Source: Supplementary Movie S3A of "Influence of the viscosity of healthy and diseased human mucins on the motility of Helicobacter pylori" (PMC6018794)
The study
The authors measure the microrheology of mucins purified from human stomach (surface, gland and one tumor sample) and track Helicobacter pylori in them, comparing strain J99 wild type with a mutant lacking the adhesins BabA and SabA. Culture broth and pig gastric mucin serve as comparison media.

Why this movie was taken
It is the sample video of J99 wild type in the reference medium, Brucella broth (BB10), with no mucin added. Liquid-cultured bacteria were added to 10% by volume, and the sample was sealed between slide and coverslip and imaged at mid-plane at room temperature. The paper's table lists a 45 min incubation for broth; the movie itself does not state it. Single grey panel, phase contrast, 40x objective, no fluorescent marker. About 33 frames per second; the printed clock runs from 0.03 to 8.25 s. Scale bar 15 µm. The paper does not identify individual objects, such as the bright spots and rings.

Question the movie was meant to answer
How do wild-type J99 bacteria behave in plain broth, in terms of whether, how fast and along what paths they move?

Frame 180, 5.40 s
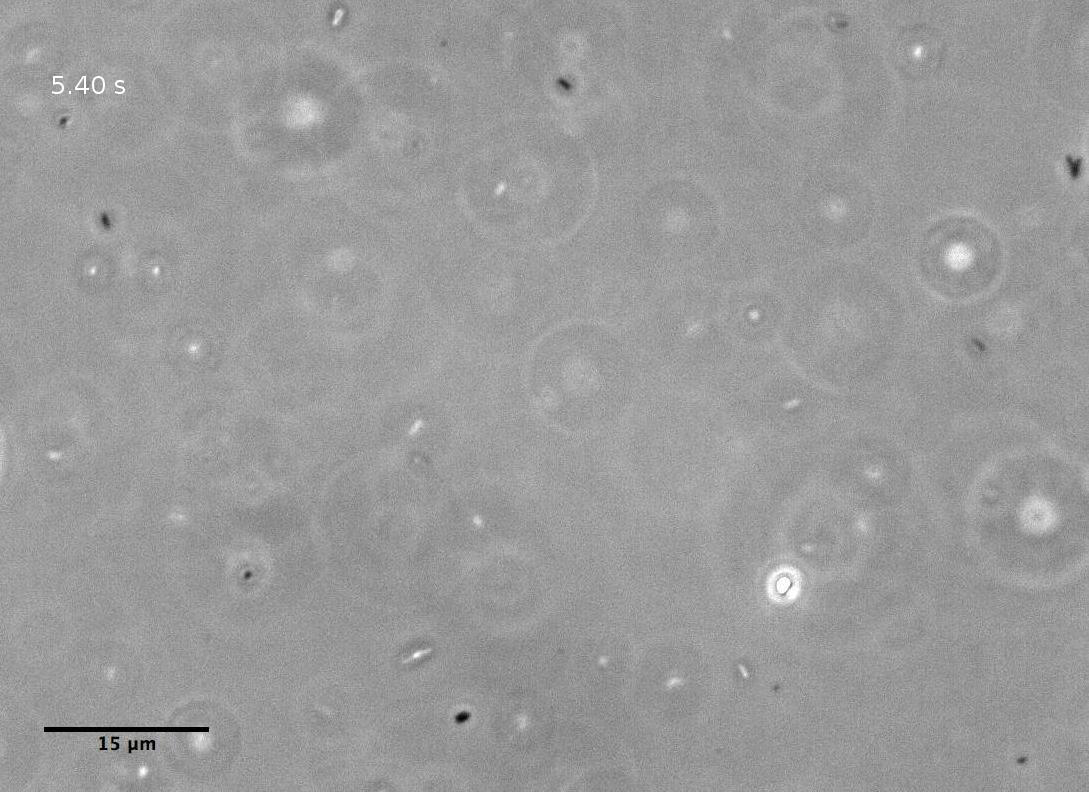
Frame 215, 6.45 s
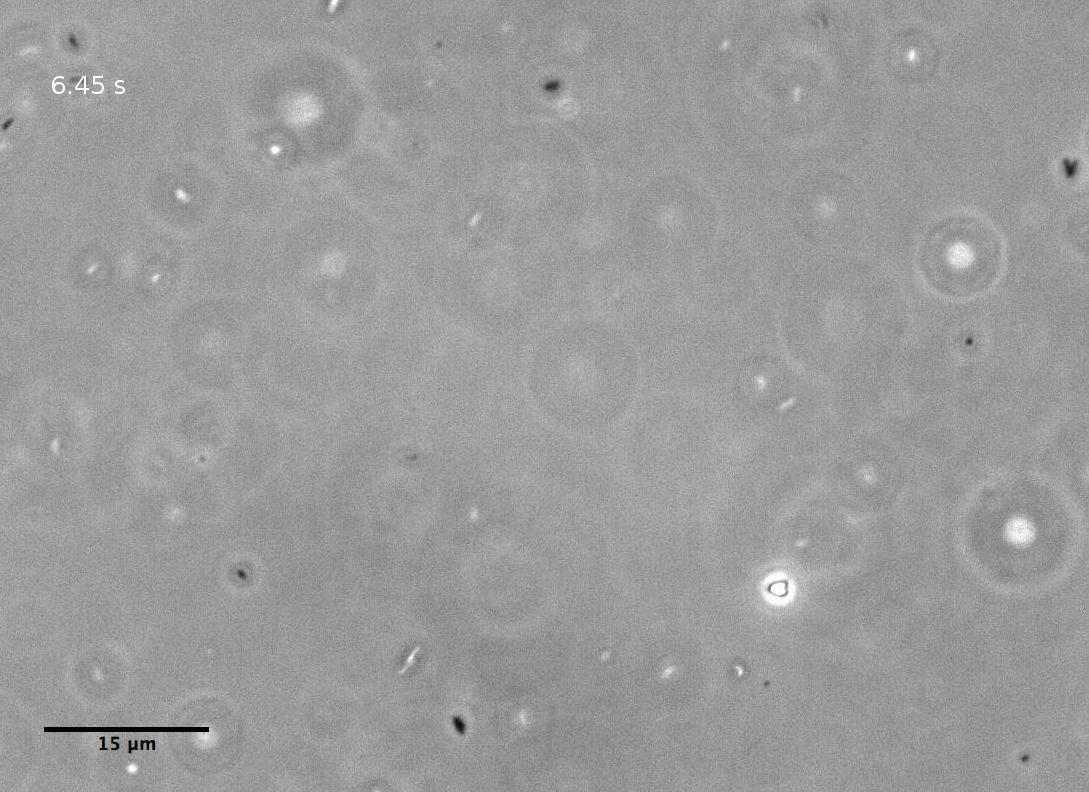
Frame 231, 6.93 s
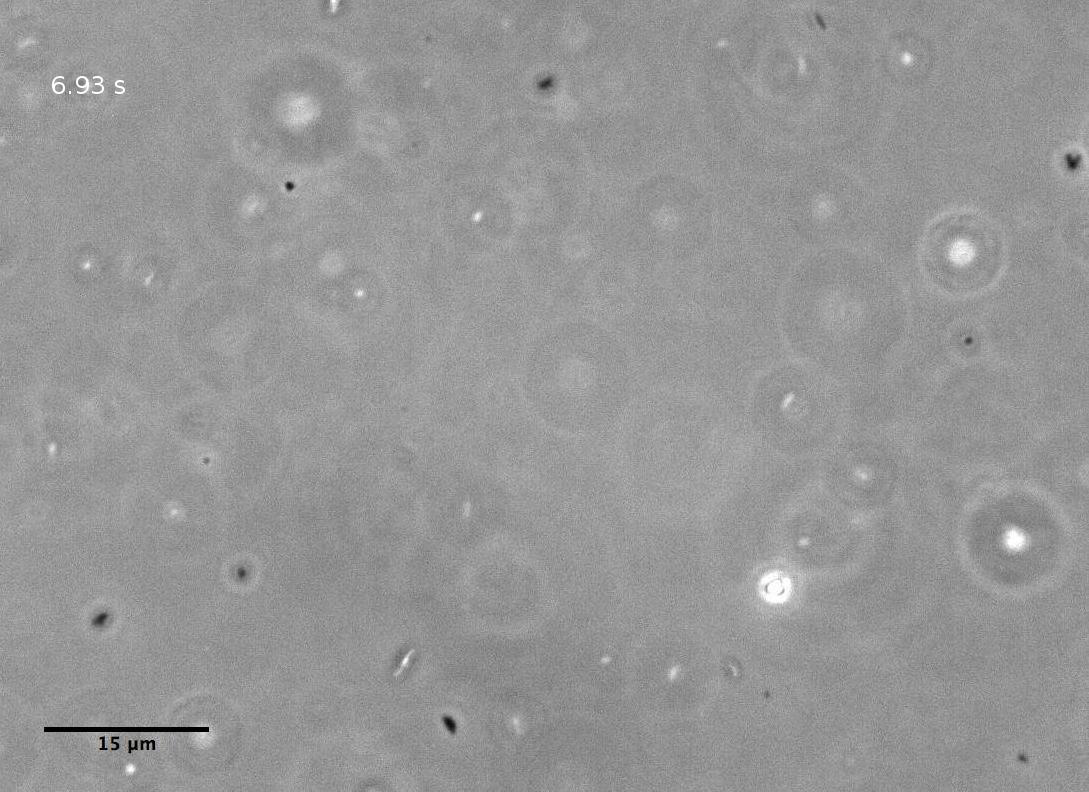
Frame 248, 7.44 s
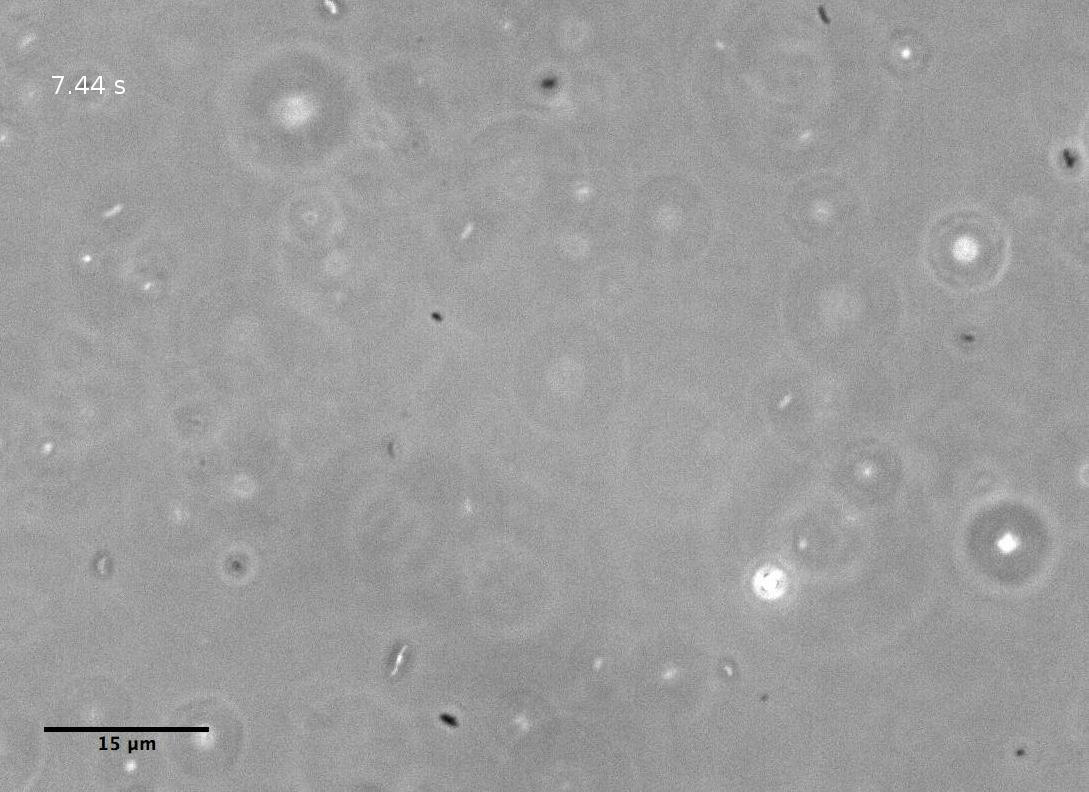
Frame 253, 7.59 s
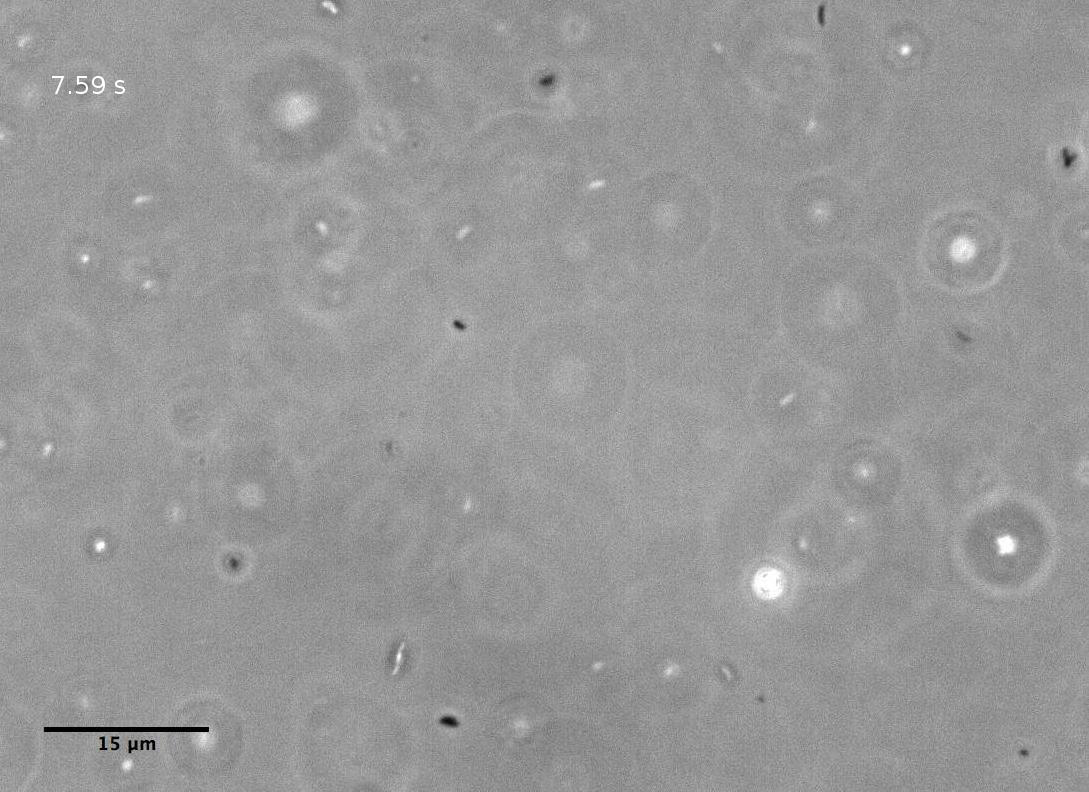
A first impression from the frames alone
One swimmer drops from a fast run to a slow state that lasts about 3 s. Seen: a cell running at about 16 µm/s stops near 5.2 s and backs off at about 3.6 µm/s. Sampled frames up to 8.25 s appear to show the same bright rod lingering near 6.5-7.0 s and then creeping down and left at roughly 4 µm/s, without recovering its former speed. The notes follow it only to 6.45 s. Inference: a reversal alone does not explain this, because established work reports pusher/puller differences of about 1.5-fold. Partial bundle failure, loss of active motors, a changed flagellar shape or drag from an unseen partner could explain a lasting fall in thrust within one cell. It argues against speed being a fixed property of each individual.

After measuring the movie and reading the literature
Swimming stomach bacterium suddenly drops to low gear
One Helicobacter pylori cell, swimming in plain broth at about 16 µm/s, reversed within about one video frame and then moved at only about 3-5 µm/s until the movie ended three seconds later.

What could not be tested comes first: flagella are invisible, depth is not calibrated, and the movie ends before any recovery. The cause is therefore open, and the claim covers one cell.

Helicobacter pylori swims with a tuft of flagella at one pole and reverses by changing their rotation. Single cells are reported to be about 1.5-fold faster in one direction than the other. The cell followed here changes more. From frame 108 to 174 it runs up the field at 14-18 µm/s. It stops between frames 174 and 175, backs away along its own axis, and then moves at only 2.4-4.7 µm/s for the remaining three seconds. It is 1 of 30 fast tracks under a strict screen, and the only one of nine detected reversals in this movie with so large and long a drop, though several others were followed only briefly.

It is one continuous object, isolated from other spots, and an automatic linker found it independently. It is still propelled: displacement builds up about ballistically, and mean squared displacement is five to nine times that of two non-motile rods. The lost speed is unlikely to be hidden in depth, because its defocus ring grew during the run and then held steady. A wall is not favoured, since other swimmers nearby seem to lie deeper, but a non-motile rod shares the same ring, so it is not excluded.

At frames 222-230 the cell goes back 1.35 µm and then turns again. If real, these further reversals would show slow swimming in both directions. Non-motile rods never moved that far in eight frames, but 5 of 29 other slow tracks did at least once, and the cell may be tilted. This point is probable only, and it is the weakest link against a plain reversal.

Similar slow-downs appear by eye in both pig-mucin movies, where the medium may hold cells; none was clean in the mutant in broth.

The source paper says that speeds vary widely and over time, and its pooled histograms contain both of this cell's speeds. Fig. 5 adds only pooled reversal and motile percentages for broth. A review repeats that speed changes with time. In Pseudomonas putida a slow phase comes from flagella wrapped round the body; whether anything like it happens here is untested. What is left as new is the size and duration of the drop in one tracked cell: a modest case of a known kind, needing labelled flagella and 3D tracks.

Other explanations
1. Plain pusher/puller reversal. Against: published per-cell ratio 1.5 +/- 0.4, 250 cells at 37 C, here about 4.6. For: the test that would exclude it, a secure slow leg in the original direction, is weak (0.25 s). That ratio was measured under other conditions; room-temperature J99 was not tested. About 15%.
2. Speed hidden along the optical axis. Against: ring 36-41 px for most of 3 s versus +15 px in about 0.5 s before. Ring-to-micrometre scale not calibrated. About 3%.
3. Identity swap: about 1%.
4. Wall contact. For: axial motion stops exactly when the cell stops, and a nearby non-motile rod has the same ring. Against: two swimmers 15-25 µm away show larger rings, judged to be on the same side of focus; that side is inferred. About 8%.
5. Drag from attached or unseen debris. For: a large static ring lies beside the stop. Against: it is far out of focus and the cell leaves it while staying slow. Thin debris untested. About 12%.
6. Drift or Brownian motion: about 1%.
Rivals 1 and 5 can overlap with the best explanation.

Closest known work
Nearest: PMC7834020 (opened), Antani et al.: H. pylori alternates fast and slow runs at reversals, ratio 1.5 +/- 0.4. Same: speed changes at a reversal in one cell. Differs: here about 4.6-fold. Its table lists 3.9 for Burkholderia and 3.4 for Vibrio fischeri.
PMC5711944 (opened), Hintsche et al.: P. putida has a slow phase with the polar bundle wrapped round the body. Same: slow phase within one cell. Differs: other species, flagella seen, and wrapping follows pulling at turn angles near 0, unlike the reversal here.
PMC10058440 (opened), review: H. pylori speed distributions broad partly from 'temporal changes in speed during swimming'.
PMC6158295 (abstract only): H. suis extended and wrapped bundles.
PMC9021275 (abstract only): model of push, pull, wrap and pauses.
Left as new: the size and at least 3 s duration of the drop in one tracked H. pylori cell.

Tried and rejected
Control for the second and third reversals: two rods support them, 5 of 29 automatic tracks do not, so the claim was lowered. First suspected an identity swap among three cells right of centre: wrong cells. Wall arrest by ring size: not favoured, not excluded. Body-angle jitter: uninformative, non-motile rods range 7-17.5 degrees. Population reversal ratios (median about 2.8-2.9 in all four movies): selection and tracker errors bias them upward, so not used; taken at face value they would make large ratios common and this cell less special. Patch drift was contaminated by swimmers. A check printed raw spots, checks crashed, a check gave no output: none is used.

